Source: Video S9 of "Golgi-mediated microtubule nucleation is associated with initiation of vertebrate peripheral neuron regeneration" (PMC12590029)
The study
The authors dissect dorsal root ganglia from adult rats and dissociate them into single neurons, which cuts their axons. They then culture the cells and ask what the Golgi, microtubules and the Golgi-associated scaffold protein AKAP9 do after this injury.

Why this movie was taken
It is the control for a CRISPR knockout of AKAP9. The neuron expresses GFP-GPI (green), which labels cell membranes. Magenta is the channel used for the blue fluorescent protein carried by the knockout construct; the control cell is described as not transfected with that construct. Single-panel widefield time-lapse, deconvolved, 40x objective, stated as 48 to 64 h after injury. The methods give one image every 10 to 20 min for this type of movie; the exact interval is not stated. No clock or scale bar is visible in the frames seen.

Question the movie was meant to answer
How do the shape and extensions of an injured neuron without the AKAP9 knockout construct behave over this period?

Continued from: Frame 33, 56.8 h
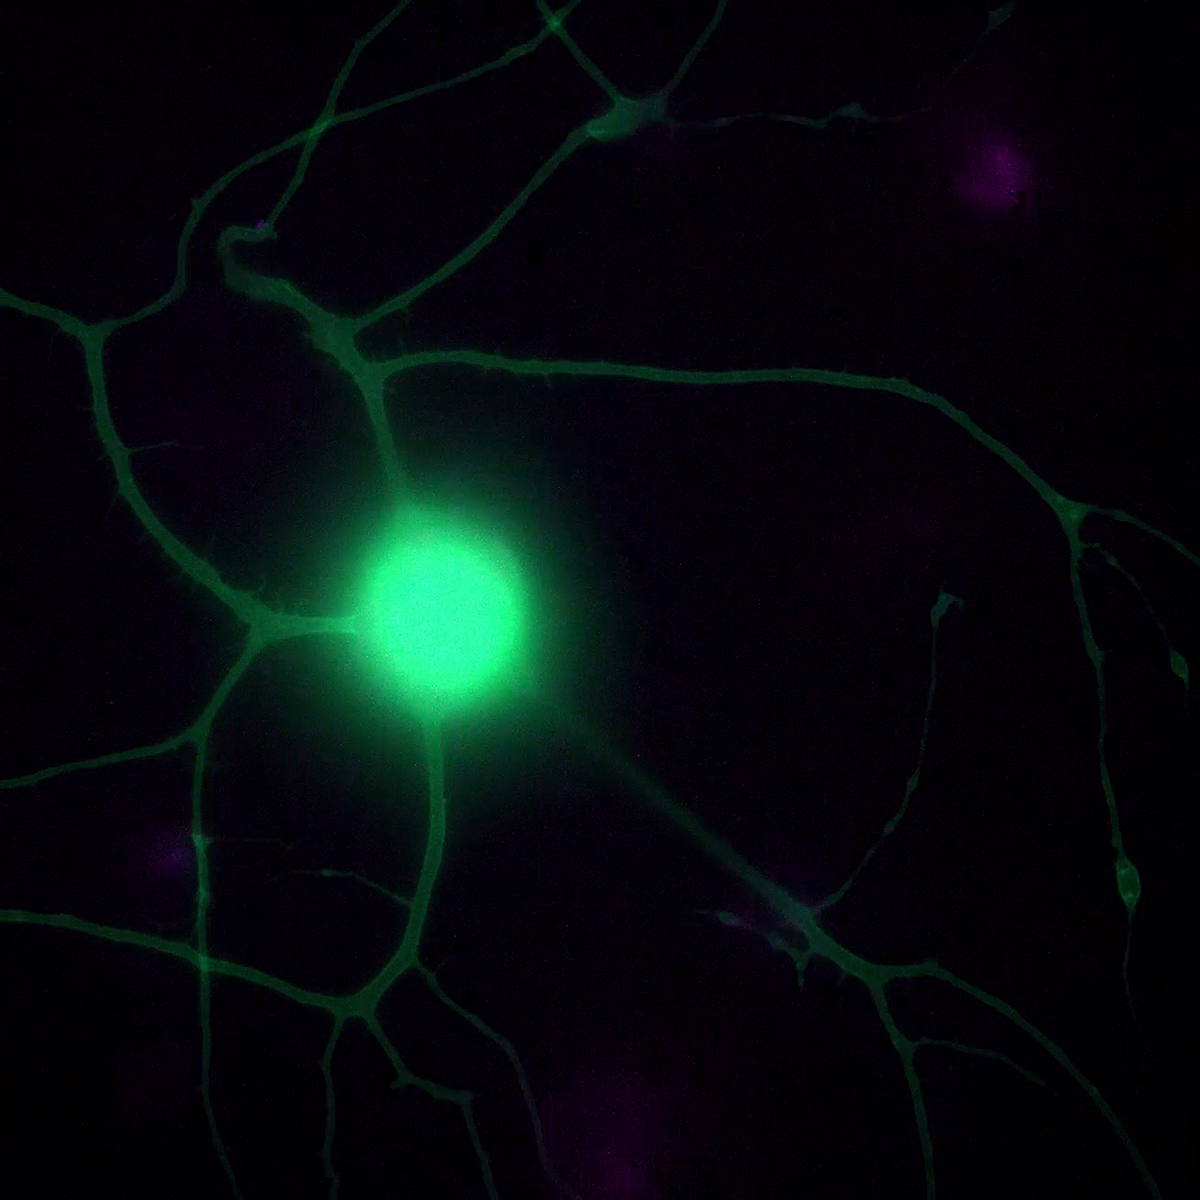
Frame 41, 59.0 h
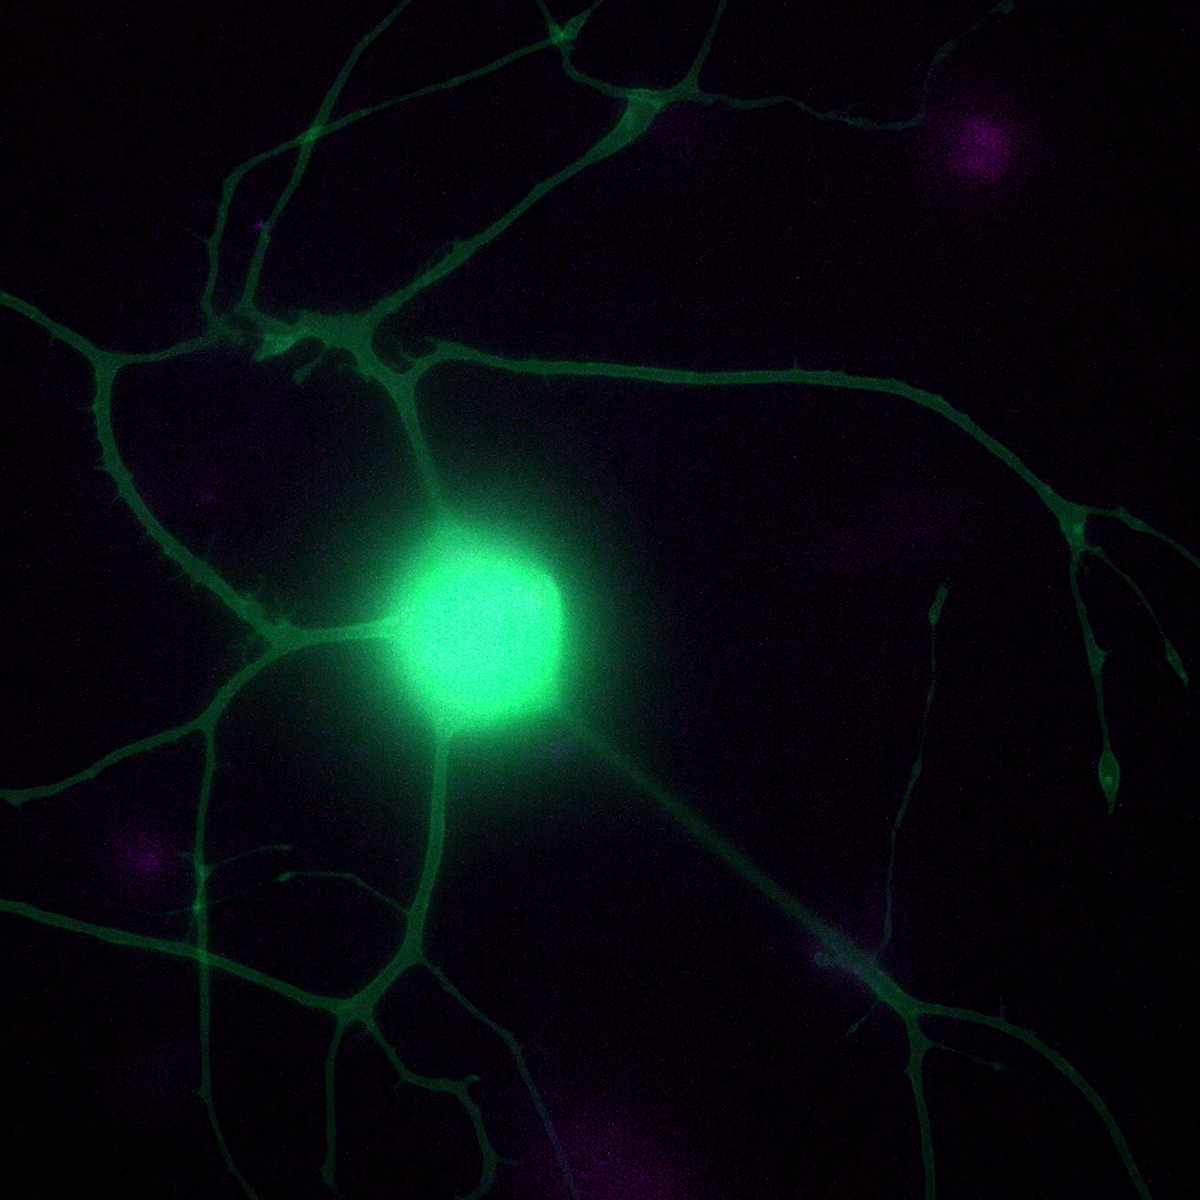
The neuron's force balance has reversed: the soma moves about a fifth of a diameter away from the second sheet, toward the opposite process. That process's node also moves outward, by a quarter of a diameter at its fork and about two-fifths at the ascending branch's base, shedding most of its trailing spikes while its shaft stays straight. This suggests it is pulling the soma through adhesions. The second sheet's node now gives slightly and its neck lengthens, so its anchorage was not permanent.

The mobile branch point's stall was temporary. Its hooked front advances to the thin neurite by about 57.7 h, then collapses inward between 58.2 and 58.8 h, leaving ragged membrane. The thin neurite's bend is drawn the same way, suggesting adhesion between siblings and contraction, probably by actomyosin, though overlap cannot be excluded.

Pruning continues as the curved neurite's descending growth cone retreats another half diameter and loses most of its trailing thread. Meanwhile fine branches lengthen between the process below the soma and the lower neurite, so local exploration persists.

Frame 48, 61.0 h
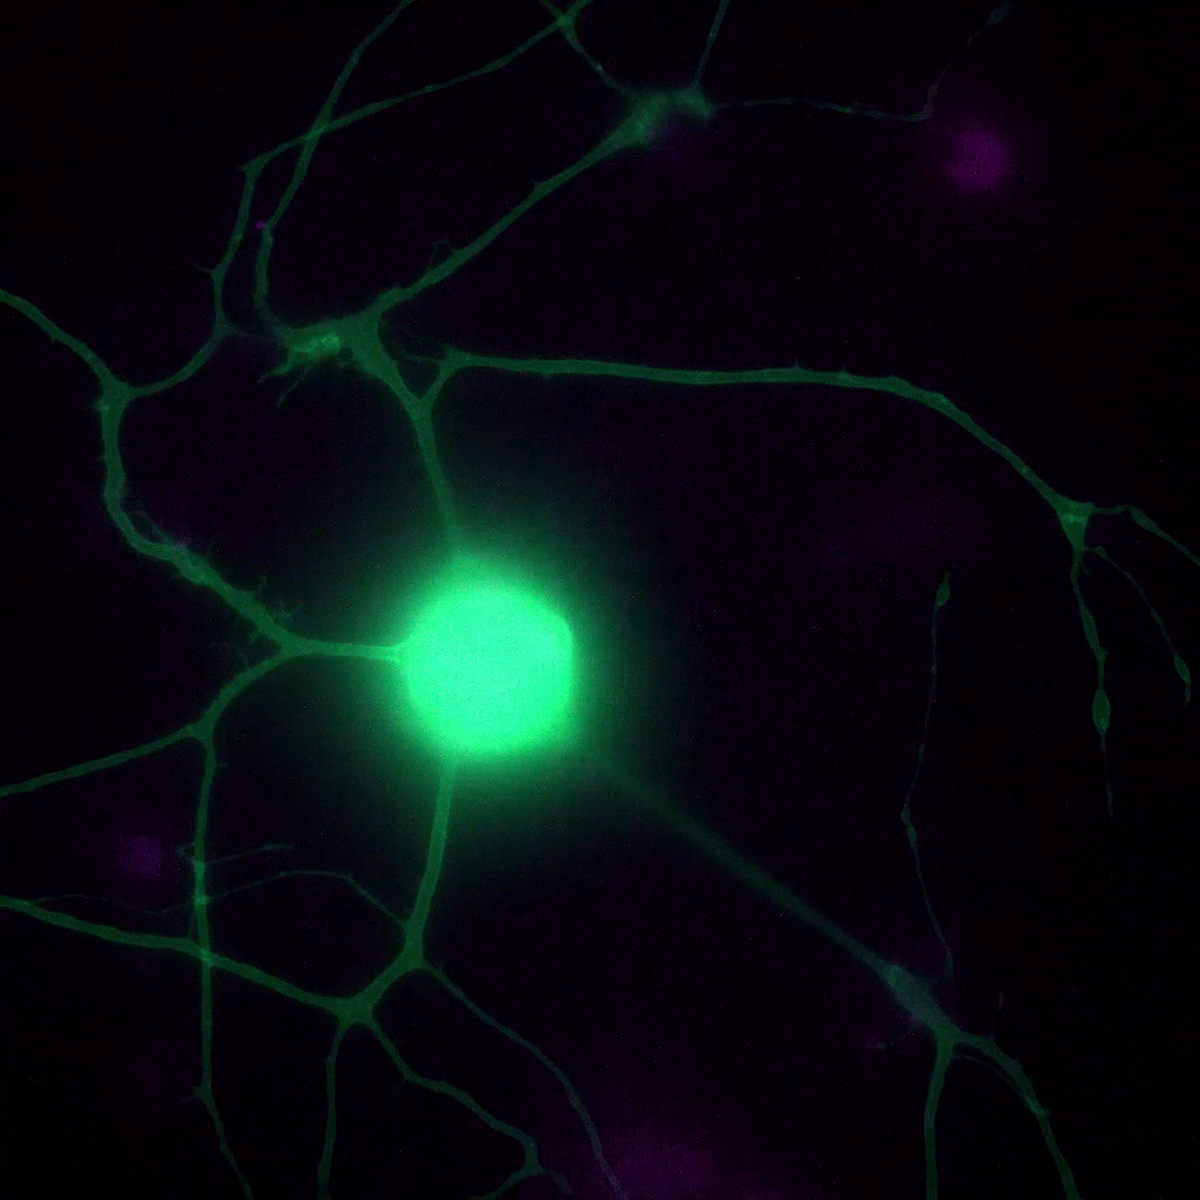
The neuron keeps redistributing tension: the opposite process's node advances another quarter of a soma diameter and the soma follows by about a seventh. The shaft between them stays straight and lengthens slightly, which supports traction at that node. Its ascending branch is carried along at the base while the tip stays put, so the branch bows and is probably anchored distally.

The second sheet's shaft does the reverse. Its outer fork moves inward, and by 60.4 h the shaft has bent into an angle, with ragged, spiky membrane along its inner half. Buckling suggests slack; the new fringe is probably local actin protrusion. Meanwhile the mobile branch point's front compacts inward by roughly a fifth of a diameter, leaving only a faint strand toward the thin neurite, whose inner segment relaxes into an arc. Much of their coupling has apparently released.

The former largest sheet's outer fork spreads into a small lamella by 61.0 h, so protrusion restarts there. The curved neurite's descending growth cone retreats further, again leaving a thread, while a branch of the process below the soma reaches outward.

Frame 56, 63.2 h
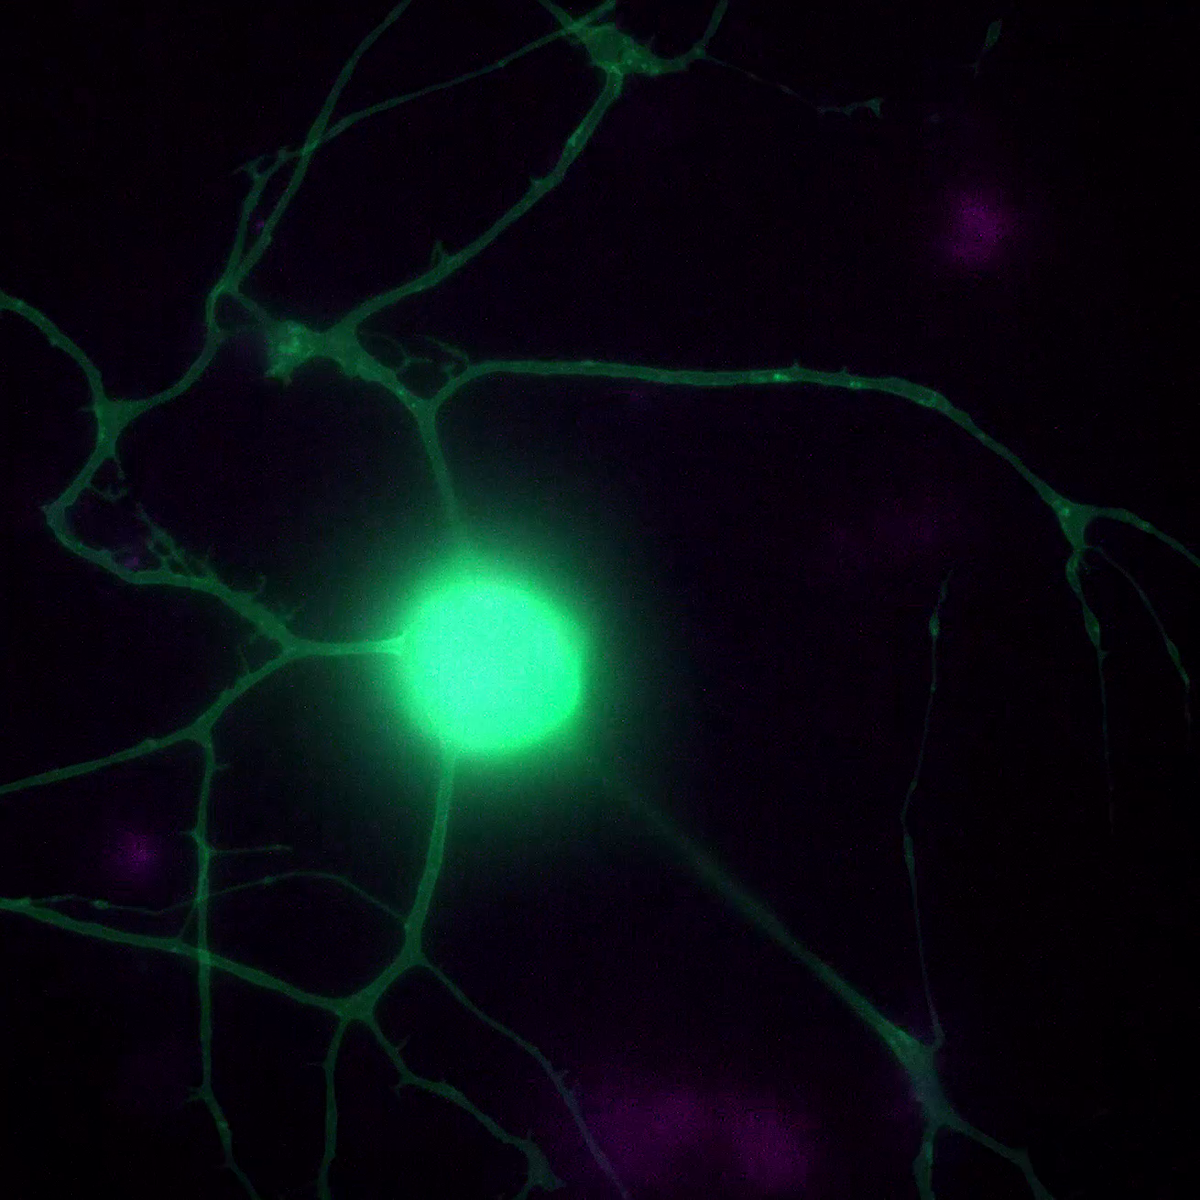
The neuron is extending at two nodes while the soma does not measurably respond. After 61.8 h, the former largest sheet's node advances about a quarter of a soma diameter. The opposite process's node moves about a third of a diameter over the interval, but the soma stays put and the shaft lengthens. Stretch or added membrane and microtubules probably absorb the pull, weakening the earlier picture of direct towing. Its ascending branch straightens as the base moves, consistent with a tip still anchored.

The second sheet's shaft bows sideways by about a quarter of a diameter, mostly by 62.1 h, leaving ragged strands along its former course. Its contour lengthens even as the outer fork moves in, so slack alone does not explain the bend: shaft elongation or a local lateral pull is likely.

From about 62.3 h, the mobile branch point's outer branch meets the thin neurite again, and a fine mesh appears near the curved neurite's base by 62.6 h. Pruning continues: that neurite's descending growth cone retreats another third of a diameter. A thread beyond the former largest sheet breaks by 62.3 h; its near end shrinks back and its far end is left as an isolated fragment. Bright membrane puncta also become more frequent along the curved neurite, possibly retrieved membrane in endosomes.

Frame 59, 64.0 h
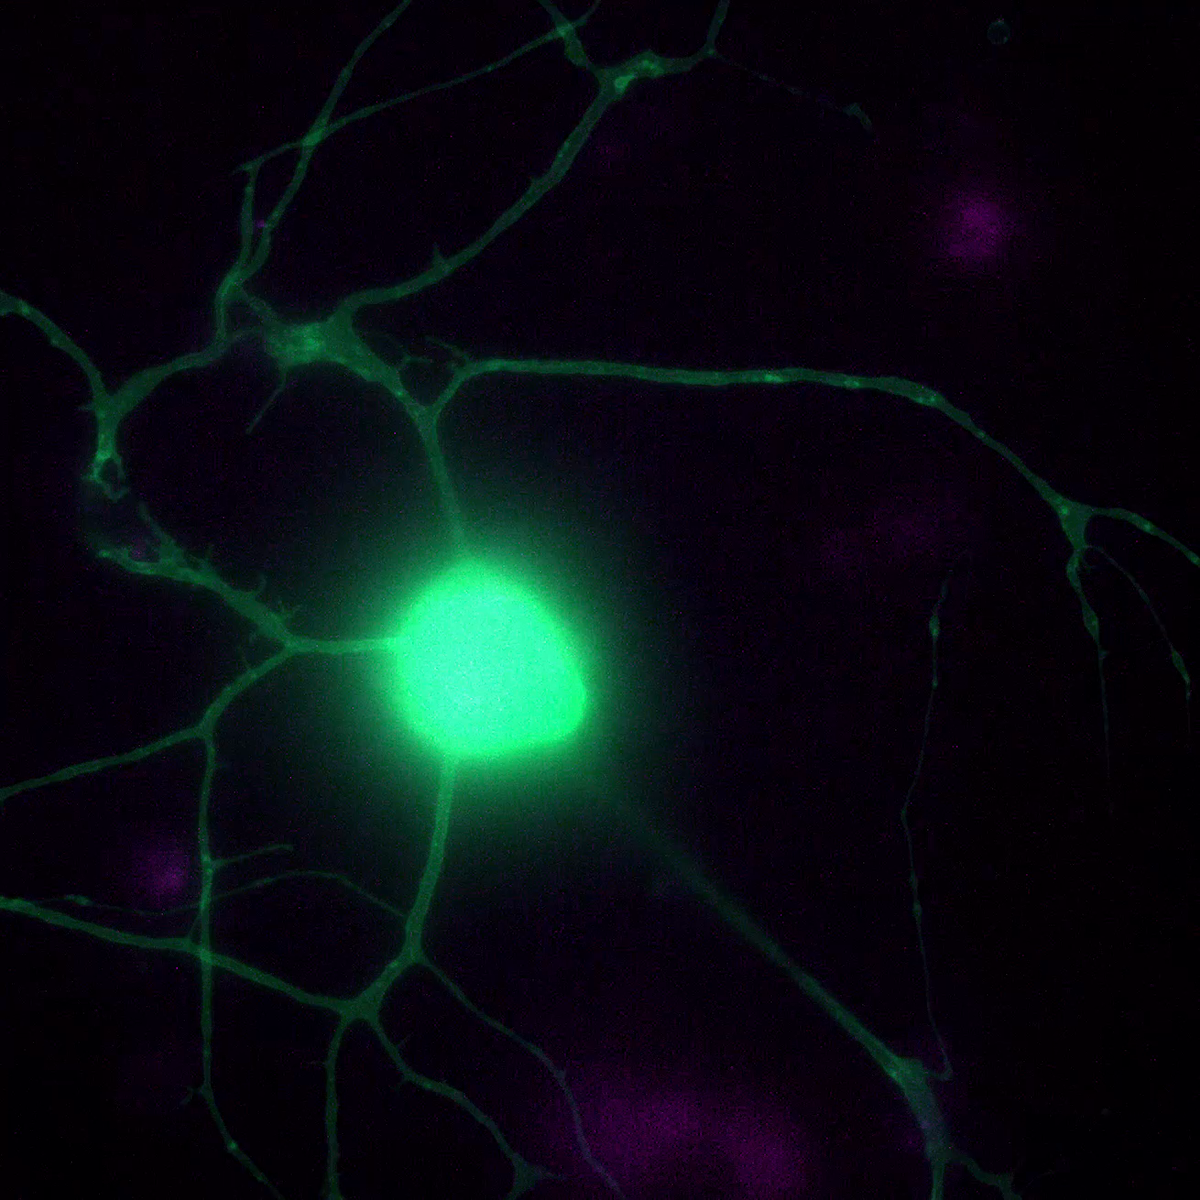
The second sheet's shaft seems to be letting go of its support at the outward bend, and a clean break is not shown. The bend is sharp at 63.4 h, then swings inward and blurs by 63.7 h; by 64.0 h two in-focus ends face a stretch of diffuse membrane signal with a smooth outer edge, while neighbouring neurites stay sharp. Total membrane signal there falls by only about a tenth, so a detached loop lifting out of focus explains it better than loss of the shaft. Rupture with membrane dispersing remains possible. Release of a laterally held bend would fit the earlier bowing, and the inner segment now lies closer to its former course.

A true separation is clearer elsewhere: the fragment already cut off beyond the former largest sheet rounds into a small ring by 64.0 h, as a resealed, unattached piece of neurite would.

The mobile branch point compacts its ragged front while extending one spike, about 0.4 soma diameter by 63.7 h, probably an actin-based filopodium. The thin neurite's inner segment moves toward this front, suggesting renewed coupling.

The former largest sheet's node slims and slips inward, partly reversing its advance. The soma spreads slightly and points a corner toward the opposite process, with little displacement, consistent with altered tension. The arbor thus ends still remodelling, with even an established shaft losing its hold.

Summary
Regrowth after axotomy needs membrane delivered through the secretory pathway, microtubules to support shafts, and actin and adhesions to move tips. This movie reports only the membrane, through GFP-GPI. At 48.0 h the neuron is multipolar, with two broad, spiky sheets resembling giant growth cones. By 50.5 h about half of the flat membrane has condensed into narrow, branched shafts, and by 54.6 h about two-thirds, while several tips advance and sibling contacts form and break.

From about 51.3 to 54.6 h the branch point above the soma spreads a lamella and travels toward the second sheet, drawing its neck, neighbouring shafts and, probably, the soma after it. From about 56.8 h pruning becomes prominent: the curved neurite's descending growth cone retreats in steps. The soma drifts back toward the opposite process by 59.0 h as that process's node moves outward, suggesting a shifting balance of adhesion and tension. A distal thread breaks by 62.3 h, and its cut-off end rounds up by 64.0 h. The second sheet's shaft bows by 63.2 h, and its bend then swings inward and blurs, most likely detaching and lifting out of focus. The neuron remains multipolar and active throughout.

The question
The movie answers the question partly. This neuron keeps several main processes and remodels them continuously: sheets become shafts (48.0 to 54.6 h), a branch point migrates (51.3 to 54.6 h), fine branches are pruned (56.8 to 64.0 h), and one shaft bows and probably loses its hold (61.0 to 64.0 h). It does not settle into the single-stem form of the intact ganglion, nor does its arbor visibly expand overall, although tips leave view.

The construct channel supports its identity as the control: the soma stays dim there, with only a slow rise shared with neurites and background, whereas the presumed knockout cell in the companion movie is bright. That cell shows only a short stub throughout, against the broad arbor here. This agrees with AKAP9's known role in making Golgi-derived microtubules in several cell types, though not in myotubes (PMC4639703). With one cell on each side, and Golgi and microtubules unlabelled, the frames alone cannot show that AKAP9 loss causes the difference.

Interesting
1. A branch point migrates like a growth cone (51.3 to 54.6 h), buckling the branch ahead and drawing out the neck behind. Arbor geometry may be set partly by traction at nodes. I am confident of the motion, moderately of the traction. Actin and adhesion imaging, traction-force microscopy or laser cutting of the neck would test it.

2. A thick shaft bows while its contour lengthens (61.0 to 63.2 h), then its bend blurs (63.7 to 64.0 h). Diffuse membrane signal still spans the apparent gap, so local detachment is likelier than a break. This may show that a shaft can be held sideways by a few adhesions and spring back when they release. I am confident of the bow and blur, moderately of detachment. Focal stacks, adhesion and microtubule imaging and longer filming would help.

3. The sheets lose about half their area within the first 2.5 h, and the soma meanwhile rounds up. This could mean growth cones consolidating, with membrane retrieved or redistributed, or a response to the start of imaging. In another movie of the study, a neuron without construct signal instead roughly doubles its sheets under filming, so filming alone need not cause condensation. I am sure of the condensation, unsure of the cause. Lower light doses, delayed filming starts, and endocytosis or myosin inhibition could separate these.

